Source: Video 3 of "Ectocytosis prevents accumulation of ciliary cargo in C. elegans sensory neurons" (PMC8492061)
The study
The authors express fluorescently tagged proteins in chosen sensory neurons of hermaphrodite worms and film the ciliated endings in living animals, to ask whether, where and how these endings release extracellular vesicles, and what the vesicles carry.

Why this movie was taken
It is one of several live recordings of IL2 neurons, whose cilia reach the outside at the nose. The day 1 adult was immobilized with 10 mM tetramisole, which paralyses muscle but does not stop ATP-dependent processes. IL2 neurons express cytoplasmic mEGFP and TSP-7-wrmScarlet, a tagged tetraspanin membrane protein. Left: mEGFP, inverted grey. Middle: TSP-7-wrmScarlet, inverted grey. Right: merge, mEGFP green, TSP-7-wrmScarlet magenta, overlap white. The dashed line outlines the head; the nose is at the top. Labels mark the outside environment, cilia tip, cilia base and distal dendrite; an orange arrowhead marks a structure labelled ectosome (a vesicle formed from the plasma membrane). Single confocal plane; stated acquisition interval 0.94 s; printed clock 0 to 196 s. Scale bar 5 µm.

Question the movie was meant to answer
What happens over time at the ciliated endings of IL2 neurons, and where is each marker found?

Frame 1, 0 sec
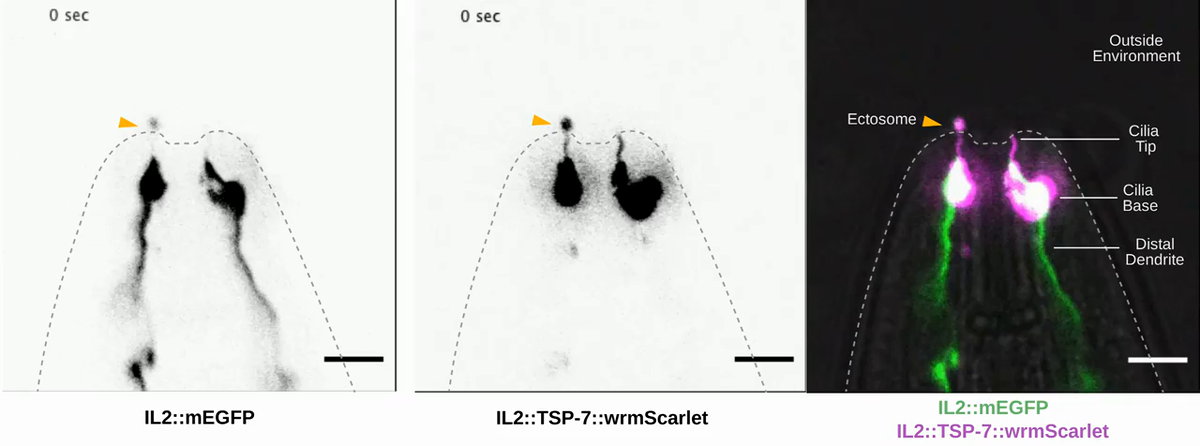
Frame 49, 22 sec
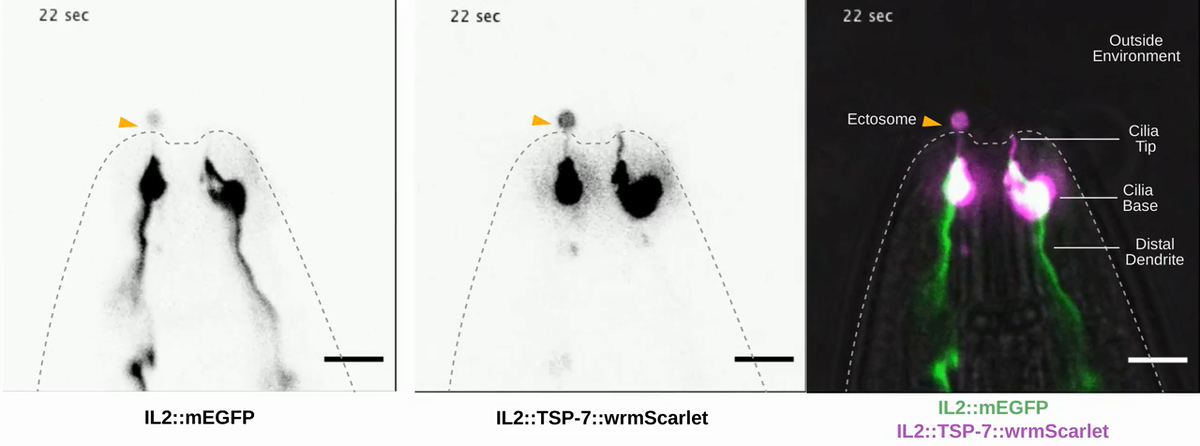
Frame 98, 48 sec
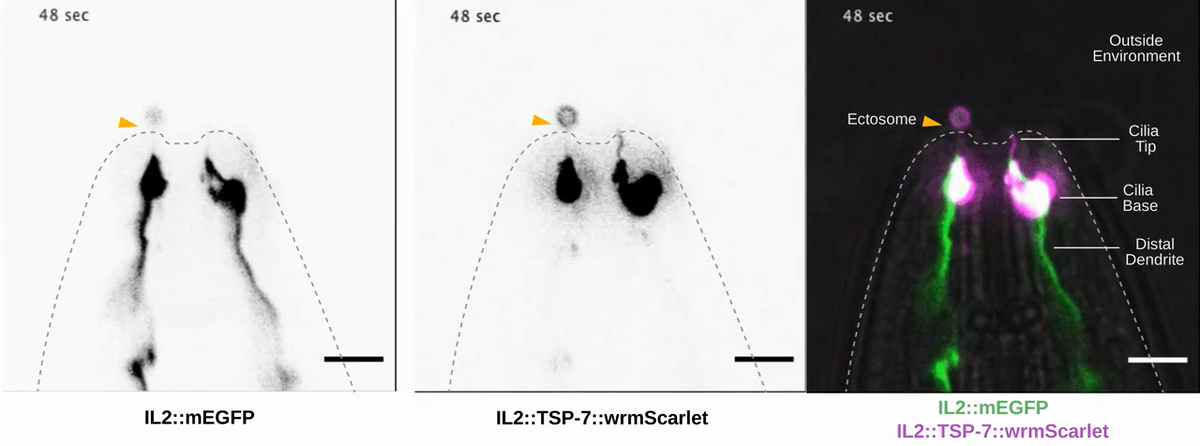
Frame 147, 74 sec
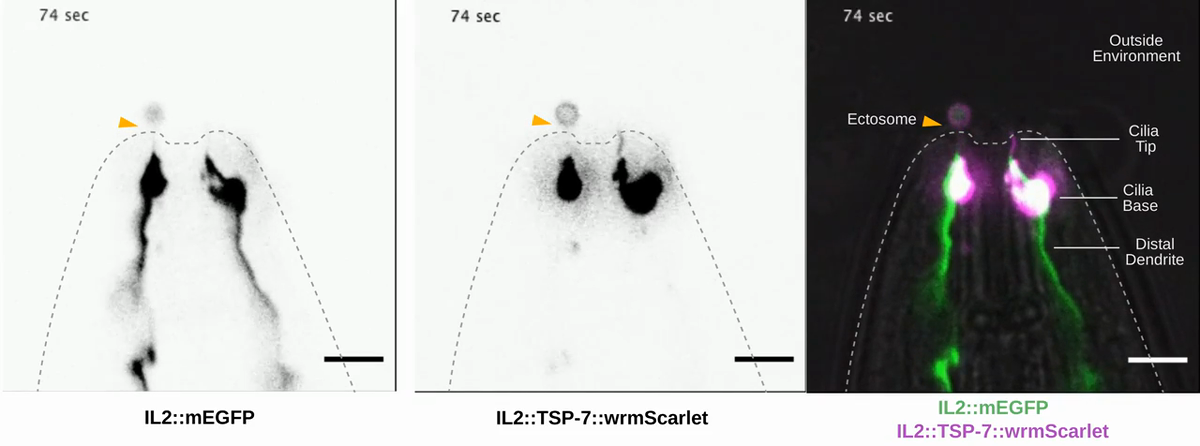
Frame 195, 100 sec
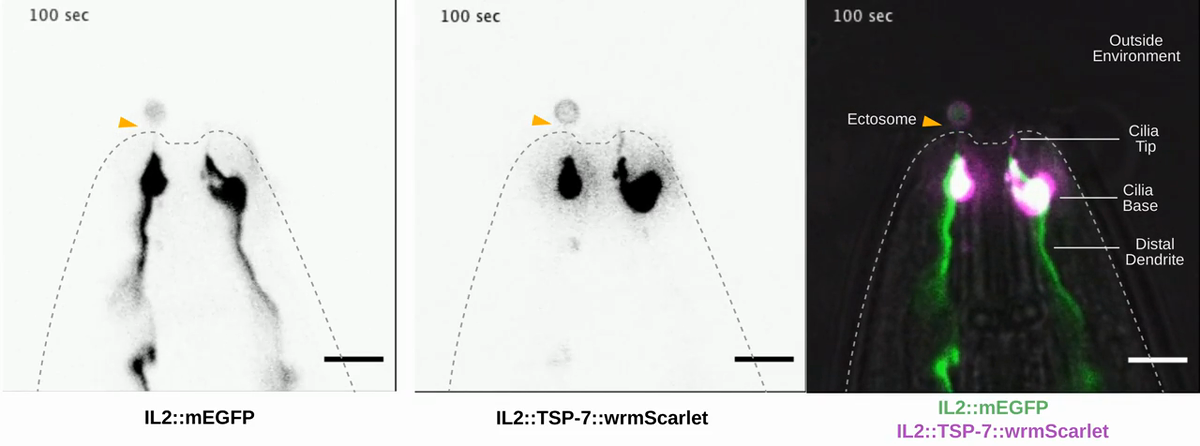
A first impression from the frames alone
The bulb needs far more membrane than its cilium could contain. Seen: a sphere-like bulb of about 2.6 µm sits on a thin cilium that remains in place. Calculation: such a sphere has about 20 µm² of surface, against roughly 2 µm² for a cilium 2.8 µm long and an assumed 0.2 µm wide. Since bilayers stretch only a few percent, most of the membrane must come through or past the cilium from the base or dendrite, or from a folded reserve, within about 150 s. This suggests a fast membrane conveyor through the cilium, and a shed body much larger than the submicron vesicles usually called ciliary ectosomes. The route and source are not seen.

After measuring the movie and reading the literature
Nerve cilium's shed bubble outgrows the cilium's membrane
In one filmed event, a worm sensory cilium inflates a bubble about 2 micrometres wide in two and a half minutes, with several times more membrane than the cilium itself should have; the source of that membrane was not seen, and the authors already inferred a fast membrane flow from this movie.

An IL2 cilium opens to the outside at the nose, and in this movie its tip inflates a round body that detaches. The first reader argued that the bubble needs far more membrane than its cilium holds. This is one event: of two growing IL2 buds measured, one exceeds its cilium and one does not. The tests that would show where the membrane comes from, photoconversion and electron microscopy, cannot be run on this file.

The arithmetic survives at a smaller size. Fits give about 0.9 µm at the start and 2.0-2.2 µm before release, not 2.6 µm, so the final surface is about 13-14 µm². The stalk is about 2.7 µm long, close to the 2.8 µm measured by electron microscopy. With an assumed width of 0.2-0.3 µm its membrane is about 2-2.6 µm². The bulb adds roughly four to six cilium areas on film, so most membrane came from outside the visible cilium or from a folded store.

The choice between these is open. For supply from the cell, mEGFP keeps entering the bulb, nearly threefold before release. That proves a cytoplasmic link, not membrane flow, and the mEGFP base does not shrink but slightly grows. For a folded store, the bud starts dense and its fitted mEGFP concentration falls fourfold in the first minute, though focus may exaggerate this. TSP-7 totals cannot decide: bleaching is uncertain by threefold, and most tested rates leave the total flat or falling, while the fastest makes it rise with area. The hollow-shell fits are limited by clipping and blur. I favour supply from base or dendrite, about 65%, with early unfolding possibly contributing.

'Conveyor' says too much. Growth of 0.06-0.1 µm²/s means membrane sliding at about 0.1-0.15 µm/s along a thin cilium, which ordinary flow could provide (inference). No moving membrane is seen in the stalk, whose TSP-7 is faint after about 47 s.

In Video 2 the bud reaches about 0.5 µm; Video 4 shows no growth. Still Figure 2F shows bodies of a few µm outside the nose. These are overexpressing animals, and the authors warn of artefactual release.

The paper has the central point: an about 2 µm ectosome formed in about 150 s, 'suggesting a fast directional membrane flow towards the cilia tip', for this very movie. Resupply of shed ciliary membrane is known in Chlamydomonas, over hours. What is left is a quantitative footnote: an area budget for a single event.

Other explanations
1. Folded or packed membrane in the first bulb unfolds as water enters (about 27% as main source; a share in the first 30-60 s is plausible). For: dense start; fitted mEGFP concentration falls fourfold in 58 s; TSP-7 total may stay flat or fall after 30 s at four of the five non-zero bleach rates tried, the fourth rising only to 1.19. Against: a body of at most about 0.9 µm would have to hold about five times its surface. The shell-versus-filled test does not exclude it: frame 1 is clipped and near resolution, the blur values sit at the edge of the tested range, and the filled fit hits its size limit late.
2. Membrane stretch alone (under 1%): needs at least fourfold area; bilayers stretch a few percent (established knowledge).
3. Focus or blur making growth appear (about 4%): both channels grow alike, the ring resolves, and size nearly holds after release. Focus change could still exaggerate the early mEGFP dilution.
4. Outside vesicles fusing (about 3%): none seen.
5. Overexpression, tetramisole or mounting may drive the event whatever the membrane source: untested. The strain is an overexpressing array; overexpressed cargo changes vesicle size and base area in ASER.

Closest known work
Nearest: PMC8492061 (source, opened): same movie, size, duration and inference of fast membrane flow to the tip. Left as new: only the explicit area budget against the cilium and the growth and marker curves, from one event.
PMC3554728 (opened): Chlamydomonas flagella shed at least 16% of their surface per hour, a whole flagellar membrane in 6 h or less, and must be resupplied by the cell. Same principle; differs in many mostly 20-50 nm vesicles over hours, versus one 2 µm body in about 2.5 min.
PMC3965213 (opened): IL2 cilium length 2.8 ± 0.5 µm and exposure through the pore; no budding.
PMC7435257 (opened): ciliary bulbs in cultured cells released by fluid flow, with an osmotic-artefact debate; no membrane supply measurement in the passages read.
PMC9829181 (opened): polycystin moves from base to ciliary tip and EVs, tip FRAP maximal within 250 s; protein supply, not bulk membrane.
PMC10023159 (abstract only): exophers of several µm from touch neurons; not ciliary.

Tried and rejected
Diameter 2.6 µm: replaced by about 2.0-2.2.
TSP-7 totals to choose between inflow and unfolding: inconclusive. Bleach proxies run from about 0.004/s (halo, released vesicle) to 0.014/s (spot, right stalk), which spans loss, no change and a rise matching area.
Early disc as visible internal membrane: not supported, since blur of a shell explains the centre signal; unresolved folds not excluded.
Shell model as a precise test: shell fit error grows from 0.0015 to 0.13 late, blur parameters are at the edge of the grid, and the filled radius is capped at 1.28 µm, so late shell/filled comparisons are not used.
Base shrinkage as donor: TSP-7 saturated area falls on the budding side (890 to 445 px) but also on the other side (1536 to 878), compatible with bleaching; mEGFP saturated area rises 644 to 741.
Unusual because ciliary ectosomes are submicron: the paper itself reports up to about 2 µm.

